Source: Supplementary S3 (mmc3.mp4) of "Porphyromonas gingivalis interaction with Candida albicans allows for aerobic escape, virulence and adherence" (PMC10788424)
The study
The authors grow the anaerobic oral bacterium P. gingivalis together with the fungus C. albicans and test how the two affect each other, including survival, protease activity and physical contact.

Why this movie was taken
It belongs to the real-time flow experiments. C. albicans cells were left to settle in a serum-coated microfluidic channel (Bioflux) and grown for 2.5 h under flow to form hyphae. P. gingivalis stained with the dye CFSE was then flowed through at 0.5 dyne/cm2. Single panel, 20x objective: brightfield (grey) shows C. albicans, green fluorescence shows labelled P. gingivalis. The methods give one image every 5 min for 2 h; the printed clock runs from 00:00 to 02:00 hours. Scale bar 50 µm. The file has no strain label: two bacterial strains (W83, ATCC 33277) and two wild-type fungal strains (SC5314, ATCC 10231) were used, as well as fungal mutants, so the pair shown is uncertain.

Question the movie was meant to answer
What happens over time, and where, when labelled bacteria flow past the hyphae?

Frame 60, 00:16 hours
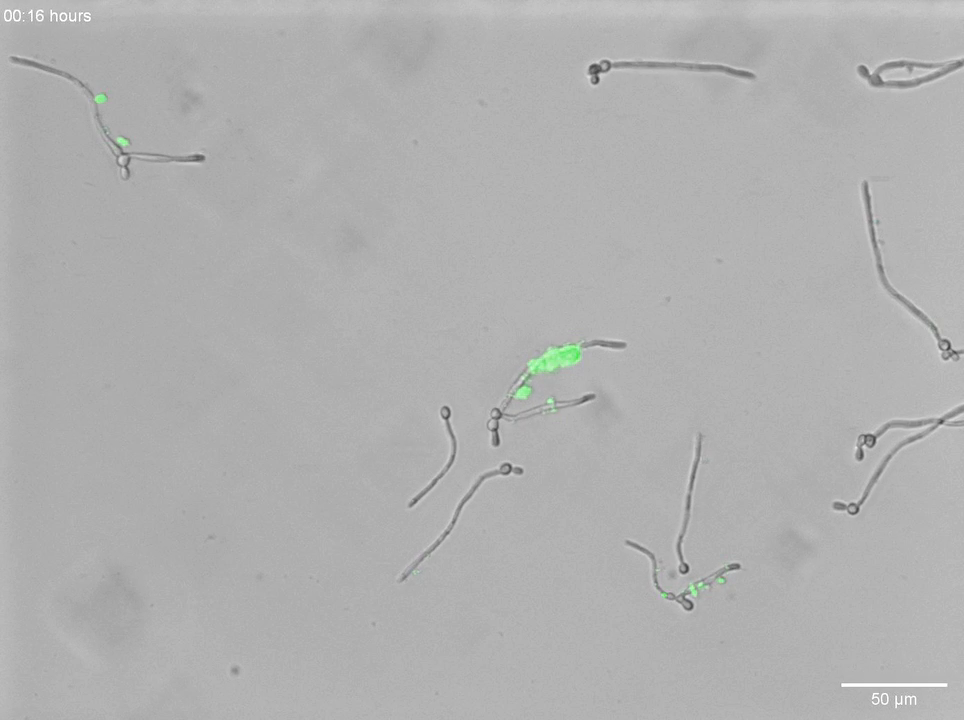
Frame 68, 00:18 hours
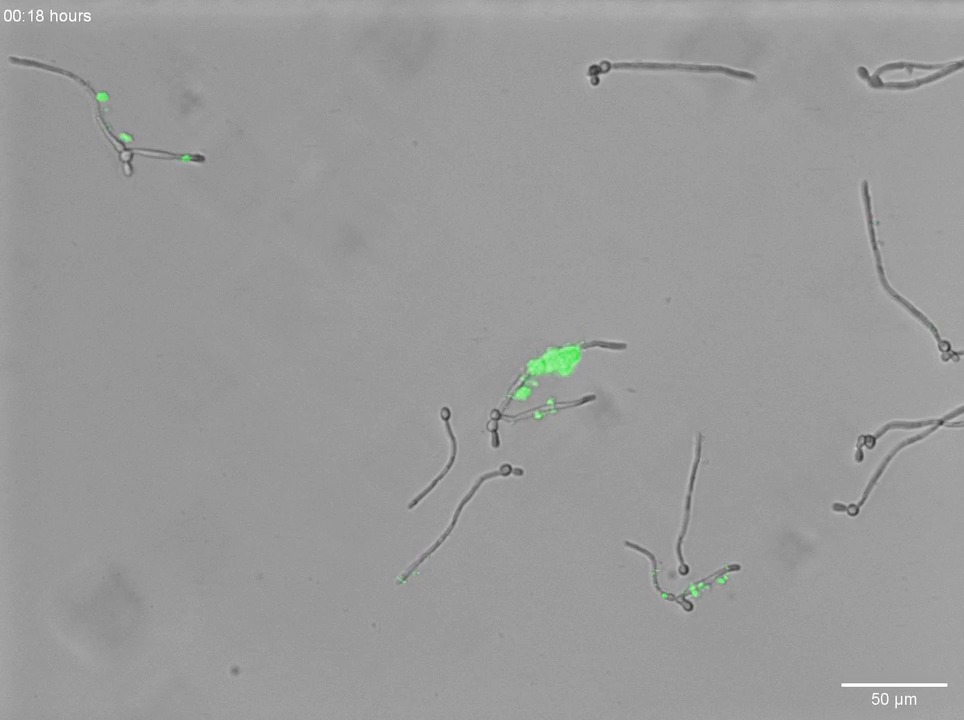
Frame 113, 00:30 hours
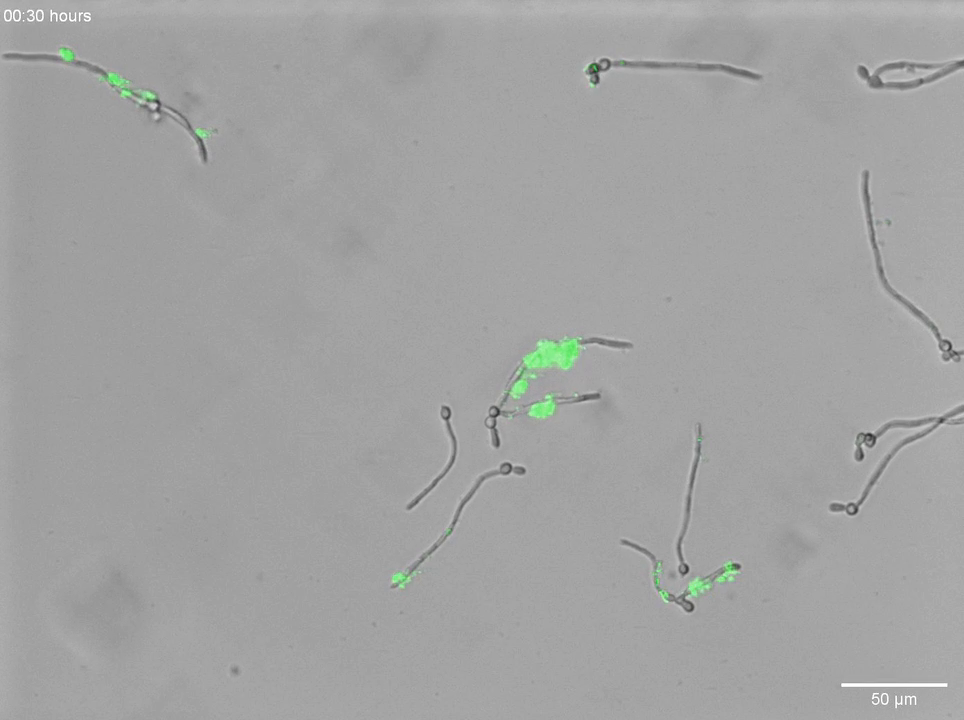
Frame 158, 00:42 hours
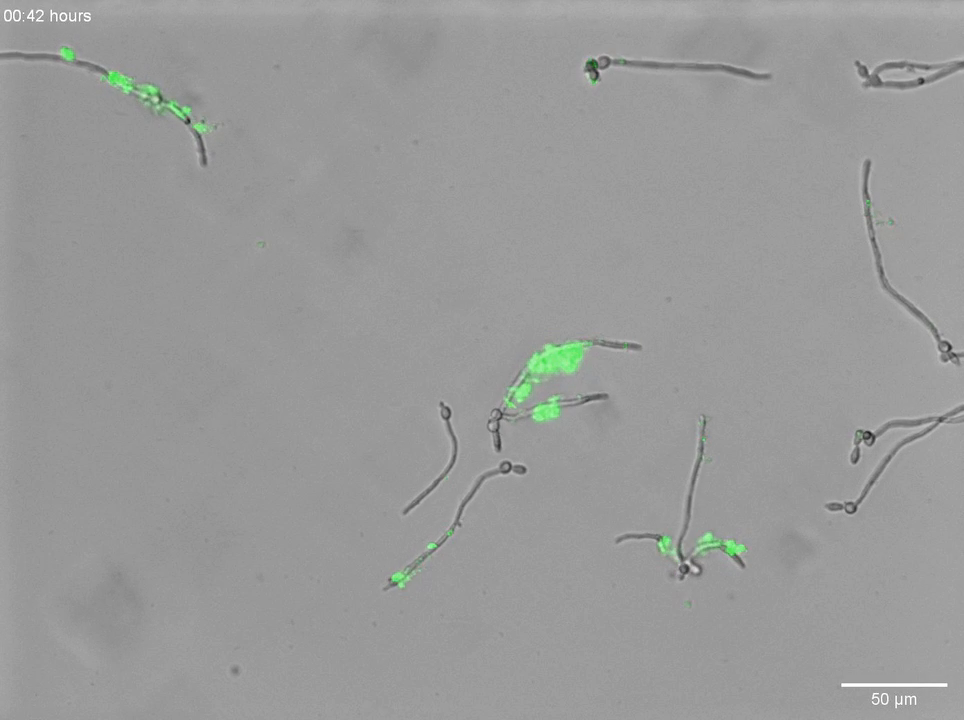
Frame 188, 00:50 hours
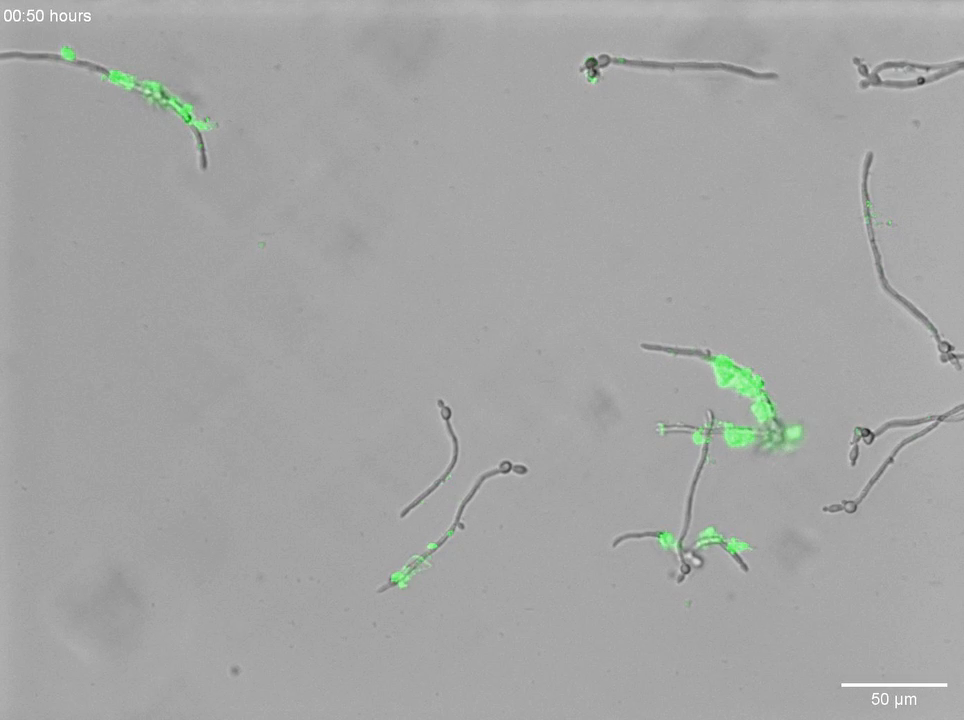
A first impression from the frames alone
Loaded fungal cells let go at the mother cell, pivot about the hyphal tip and keep their bacteria. Seen: four cells move their mother cells by about 17 to over 100 µm (00:18-00:20, 00:36-00:42, 00:44-00:46, 01:08-01:10) while hyphal tips stay almost in place and CFSE deposits travel with the hyphae. In the large displacements the base ends on the same side of the tip, probably downstream. Known: other work suggests germ-tube tips are the main grip under flow. Inference: three attachments rank by strength here, with bacteria-hypha and tip-surface outlasting mother cell-surface. Bacterial drag could therefore turn a surface-anchored hypha into a tethered carrier. One lightly loaded cell also flipped, so load may not be the cause.

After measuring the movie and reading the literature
Tip-held fungal cells swing downstream with bacteria aboard
In flowing liquid, some Candida cells suddenly swing their mother cells downstream around a filament tip that stays put (5 of the 6 shifting cells whose tips were in view), keeping their attached bacteria, but nothing here shows that the bacteria cause the swing.

What cannot be tested comes first: no bacteria-free or bead-only channel was supplied, so whether bacteria cause these movements is open, and the one comparison possible between movies goes against a simple load rule.

A Candida cell under flow may be held at its mother cell, along its hypha, or at its tip. The first reader saw four cells swing about their tips and keep their bacteria. All four do move their bases. In the three that could be measured, mother cells moved 20, 15 and 130 µm while the more upstream tip moved under 2 µm, with drift of 1 px or less. Each turned toward image right, probably downstream, at nearly constant distance from that tip (71 to 70, 38 to 37, 77 to 74 µm). The fourth, tufted cell turned about a tip that stayed, but its base left the field. Label was retained in all three cells whose deposits stayed in view; in the central cell to within 0.1%.

Several measurements narrow the claim. The central cell's second tip slid 28 µm, and its main hypha was later lifted and folded. Two cells held at both tips re-bent rather than pivoted freely. In mmc2 one cluster shifted 35 µm about a tip that held while another of its tips moved; a second cell moved together with its tip; a third swung 81 µm with its tip out of view. In all, 5 of 6 shifting cells with visible tips kept at least one, and 7 of 11 tips held. Earlier lift-off, which I thought I saw, was not supported by a brightness measure.

In the main movie 4 of 4 labelled cells swung and 0 of 5 little-labelled cells did by frame 255. But the most loaded went third, and in mmc2 the two most labelled groups stayed while lighter ones moved. Lifted hyphae may catch more bacteria, longer hyphae feel more drag, and two mmc2 cells moving together suggest a flow transient is possible. Attachment order and bond ranking are also untested: staying attached under different forces does not rank bonds.

The passages and flow figures of the source paper use the movies for adherence only. Tip anchoring with mother cells trailing downstream is already reported (PMC7595616), and bacterial clusters riding on hyphae are too (PMC9565521). What remains is a direct time-lapse of long hyphae swinging about a held tip with P. gingivalis aboard: real, seen in a few cells, and a modest new case of a known kind.

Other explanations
1. Bacterial drag as a necessary contributor, 0.2. The decisive test (no bacteria, or inert beads) cannot be run here. For: 4/4 labelled versus 0/5 little-labelled cells in main; none of the main cells followed from 00:00 swung before 00:18. Against: order does not follow load in main; in mmc2 the two most labelled groups (1,732 and 1,428 px at frame 218) stay while groups with 532 and 8 px move. Reverse cause is plausible: hyphae standing into the stream may catch more bacteria.
2. Growing hyphae under steady shear, no bacteria needed, 0.55. For: germ tips anchor and mother cells trail downstream without bacteria in PMC7595616. Against: the same nominal shear for 2.5 h beforehand left bases upstream of tips, though hyphae were shorter.
3. Flow transients contribute to some events, 0.25. Two mmc2 cells shift in one interval; swings occur in both movies at 01:08-01:12, but whether they were recorded together is unknown. The other main swings occur singly.
4. Stage shift, focus change or splicing, below 0.02: drift 1 px or less and neighbours stay.
5. Full release and chance reattachment, below 0.05: tips would have to land within 2 µm of the old place repeatedly.

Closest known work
Nearest: PMC7595616 (opened by passages). Same: C. albicans germ tips as main anchor under flow, germ tubes pointing upstream, Als3 needed; it cites Wilson and Hube for the reasoning. Differs: orientation of short germ tubes, no bacteria; the passages read do not follow a settled cell changing over. Left as new: time-lapse of long hyphae swinging about a held tip with P. gingivalis aboard.
PMC9565521 (opened by passages): hyphae anchor S. mutans-Candida assemblages, bacteria hitchhike as cargo. Differs: growth-driven leaping with a polymer matrix, and better shear resistance than either species.
PMC5715965 (opened by passages): detachment of hyphal cells under flow, by biomass. Differs: no pivot in the passages read.
PMC6707306 (opened by passages): hyphae promote adhesion maintenance. Differs: no bacteria.
PMC3538519 (not opened; abstract opening): S. aureus adhesion forces along hyphae.

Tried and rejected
Stage drift, splicing, brightness jumps: rejected as causes. Load threshold: against it, order in main and the stationary groups in mmc2. 'Tips always hold': 7 of 11, and one later failed. Lift-off before the swing: seen by eye, not supported by the brightness measure, so dropped from the argument. Whole-frame change as an event detector: uninformative in mmc2, so events there were found by eye and the list may be incomplete. Box-based load includes neighbours where cells overlap (box F after 173). A mother cell entering at the left edge of main (263->270) and the mmc2 lower-left cell are left out of tip counts because their tips are out of field. Literature searches for bacterial loading releasing fungi under shear found no match, in open papers only.

